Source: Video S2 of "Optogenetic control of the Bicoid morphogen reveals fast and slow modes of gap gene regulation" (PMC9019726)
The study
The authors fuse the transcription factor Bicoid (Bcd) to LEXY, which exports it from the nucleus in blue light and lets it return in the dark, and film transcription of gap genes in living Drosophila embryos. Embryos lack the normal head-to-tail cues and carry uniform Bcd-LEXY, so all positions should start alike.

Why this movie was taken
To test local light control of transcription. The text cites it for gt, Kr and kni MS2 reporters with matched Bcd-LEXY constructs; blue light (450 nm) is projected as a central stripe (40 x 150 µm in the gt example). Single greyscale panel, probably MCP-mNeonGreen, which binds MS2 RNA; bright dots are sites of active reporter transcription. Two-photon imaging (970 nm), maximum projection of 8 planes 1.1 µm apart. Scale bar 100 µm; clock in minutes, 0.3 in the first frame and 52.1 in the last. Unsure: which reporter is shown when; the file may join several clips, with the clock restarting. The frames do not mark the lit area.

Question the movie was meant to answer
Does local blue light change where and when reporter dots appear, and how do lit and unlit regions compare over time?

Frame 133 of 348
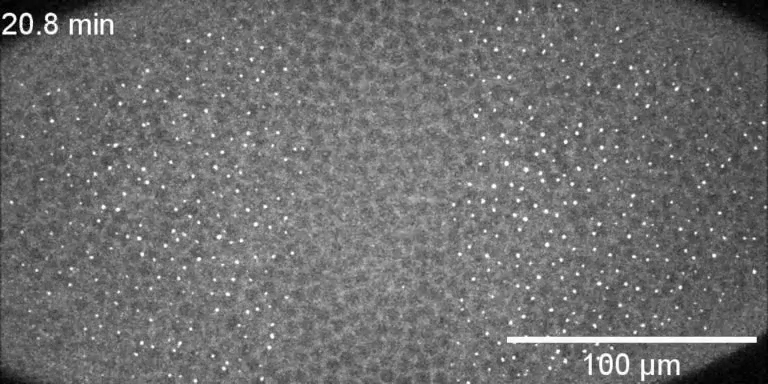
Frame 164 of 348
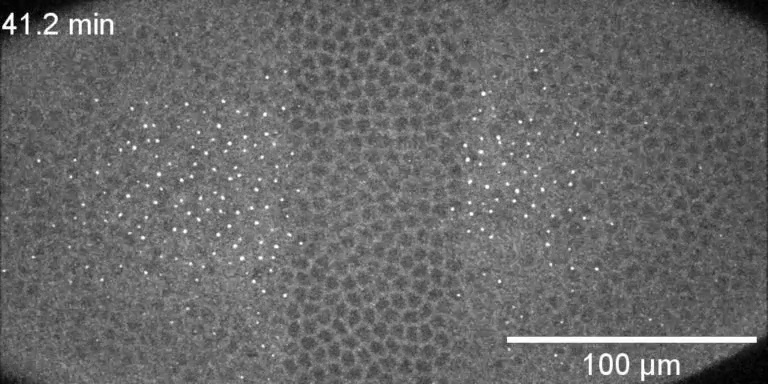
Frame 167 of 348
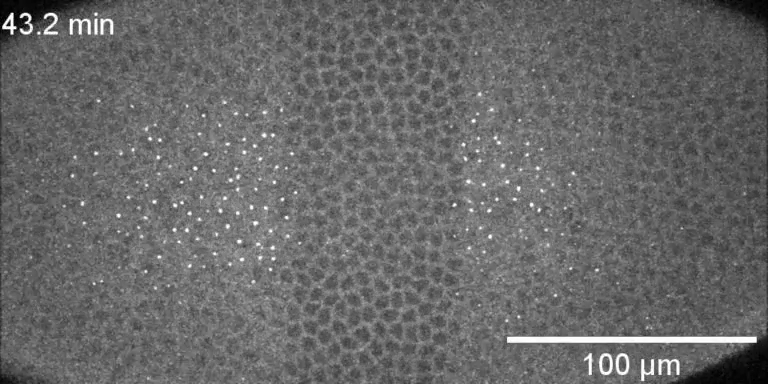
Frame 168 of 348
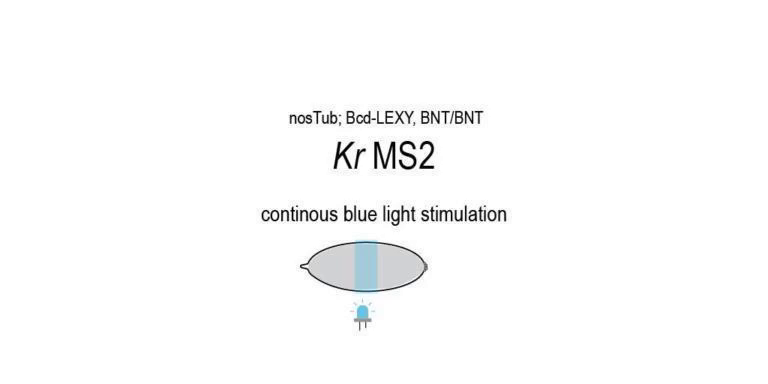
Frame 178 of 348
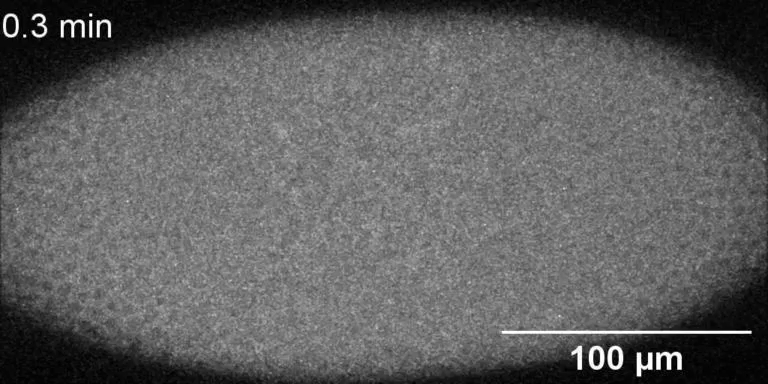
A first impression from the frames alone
Unlit gt nuclei survive only beside the lit zone: a positional pattern in nuclei that should be equivalent. Seen: gt fires across both flanks by 14 min, then distal sites fade and by 41-43 min activity is held in two domains bordering the silent band. Distal nuclei are also first on, but their lead at mitotic exit is only a few minutes, while they fall silent many minutes before border nuclei, so a fixed active window shifted by the mitotic wave does not explain it. From the notes, the study's Bcd-LEXY movie shows nearly level Bicoid outside the band. Inference: the lit zone may send a non-autonomous protective effect to its neighbours, for example a gap product made in the band that limits a gt repressor nearby, or distal nuclei may accumulate a repressor. A local change in Bicoid would thus create a longer-range pattern than the change itself.

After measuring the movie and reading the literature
Last gt spots lie beside the lit band
In one fly embryo the last visible giant transcription spots lie beside the lit band in the middle rows only, a pattern whose cause this movie cannot settle because the band sits near the centre of a curved, thinly imaged surface.

Tests first. Whether the lit band protects its neighbours needs an off-centre stripe, an unlit gt embryo or raw z-stacks; none is available. The one test I could add, a held-out comparison of spatial models, was a tie. The cause is therefore open.

The embryo carries light-sensitive Bicoid meant to be uniform, so unlit nuclei should behave alike. They do not, in the single gt clip available. At 14-15 min gt spots cover both flanks; at 43 min they are confined to two patches beside the dark band. Border nuclei in the middle rows stay above half of peak to the end; distal groups fall below it at 21-23 min after starting only 3-4 min earlier. A shifted time window cannot explain that, as the first reader said.

The first reader missed that loss also runs top to bottom. Of early spots touching the band, 28.0 of 33.8 per frame remain in the middle rows, but 5.1 of 17.1 at the top and 3.4 of 14.4 at the bottom. Protection by the band cannot alone explain this, since the band spans the view. Yet along its length the result is ambiguous: band distance with separate left and right slopes scores 150.5, and an ellipse that ignores the band 148.5. The ellipse must sit 19 um left of the frame centre.

A plain candidate is geometry. Nuclei sink 5-8 um at this stage (PMC1794437), the stack has 8 planes 1.1 um apart, and an MS2 protocol asks for extra depth for this reason (PMC7982776). Of five other reporter clips, three lose spots clearly towards the edge of the field. In Fig S5f one unlit hb embryo keeps more late foci centrally, so a stripe is not required there.

Several measurements speak against geometry alone. Distal nuclei stay faintly visible; gt distal right falls to 0.06 of peak when kni is at 0.70; kni delta-distal shows no loss on its right; and three AP boxes in Fig S2d agree until late. A real difference in gt shutdown is nearly as likely: Bcd signal falls towards the ends, though an unlit embryo shows the same dome.

The source plots the AP half of the pattern in Fig S4a without comment; Fig 5E shows only one still. What remains new is the top/bottom loss, in one embryo. I put geometry at about 45%, autonomous pattern 33%, lit-zone effect 15%.

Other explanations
1. Residual cell-autonomous AP/DV difference in gt shutdown, about 33%. For: early, strong distal gt loss, more than in kni; in the striped EGFP-Bcd-LEXY embryo the nuclear signal falls from about 91-99 near the band to 80 (left) and 68 (right) at frame 118, so it is not quite level. Against: the unlit embryo has the same dome, so concentration and imaging roll-off are not separable. Untested.

2. Lit-zone effect on neighbours, about 15%. For: retained domains flank the band; band distance with a y term fits as well as the ellipse (150.5 against 148.5); Fig S4a has a similar AP bias. Against: nuclei touching the band at top and bottom are not retained (0.30, 0.23), so a second cause is needed there; an unlit hb embryo also shows a central late bias. Untested: no off-centre stripe.

3. Earlier start with a fixed window, <5% alone. Lead 3-4 min, shutdown gap over 20 min.

4. Threshold, display or bleaching, <5%. Holds at 4 to 8 MAD; surviving spots dim on the right only (65 to 50).

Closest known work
Nearest: PMC9019726 (opened), the source. Fig S4a already plots the AP bias of late gt foci, uncommented. Left over as new: the top/bottom loss and the distance-resolved numbers, in one embryo.

PMC1794437 (opened, passages): nuclei move 5-8 um basally in stage 5. Same process; not about MS2 spot loss.

PMC7982776 (opened, passages): MS2 protocol asking for extra depth in nc14 and warning about wide domains. Same hazard; another gene.

PMC5515579 (opened, passages): optogenetic Bcd switch-off with Gt staining; light patterned in time, and no flanking gt domain seen in the passages read.

PMC3398401, PMC4302997: seen only in search results, not tests.

My searches returned no report of gt domains beside a local Bcd-off stripe; they cover open titles and abstracts only.

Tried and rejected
My first claim that a band-blind ellipse beats any band model: withdrawn; with separate left/right slopes and a y term the band model ties on held-out cells. Nuclear-hole contrast as a depth gauge: uninformative. Background roll-off: present from the start, cannot date the loss. kni delta-distal as a light-insensitive control: left end lost (0.08), right not (0.17 against 0.20), so mixed. Refocusing steps in the gt clip: none clear; compartments dip near 28-30 min and the border groups recover. Fixed window shifted by the mitotic wave: fails on timing.

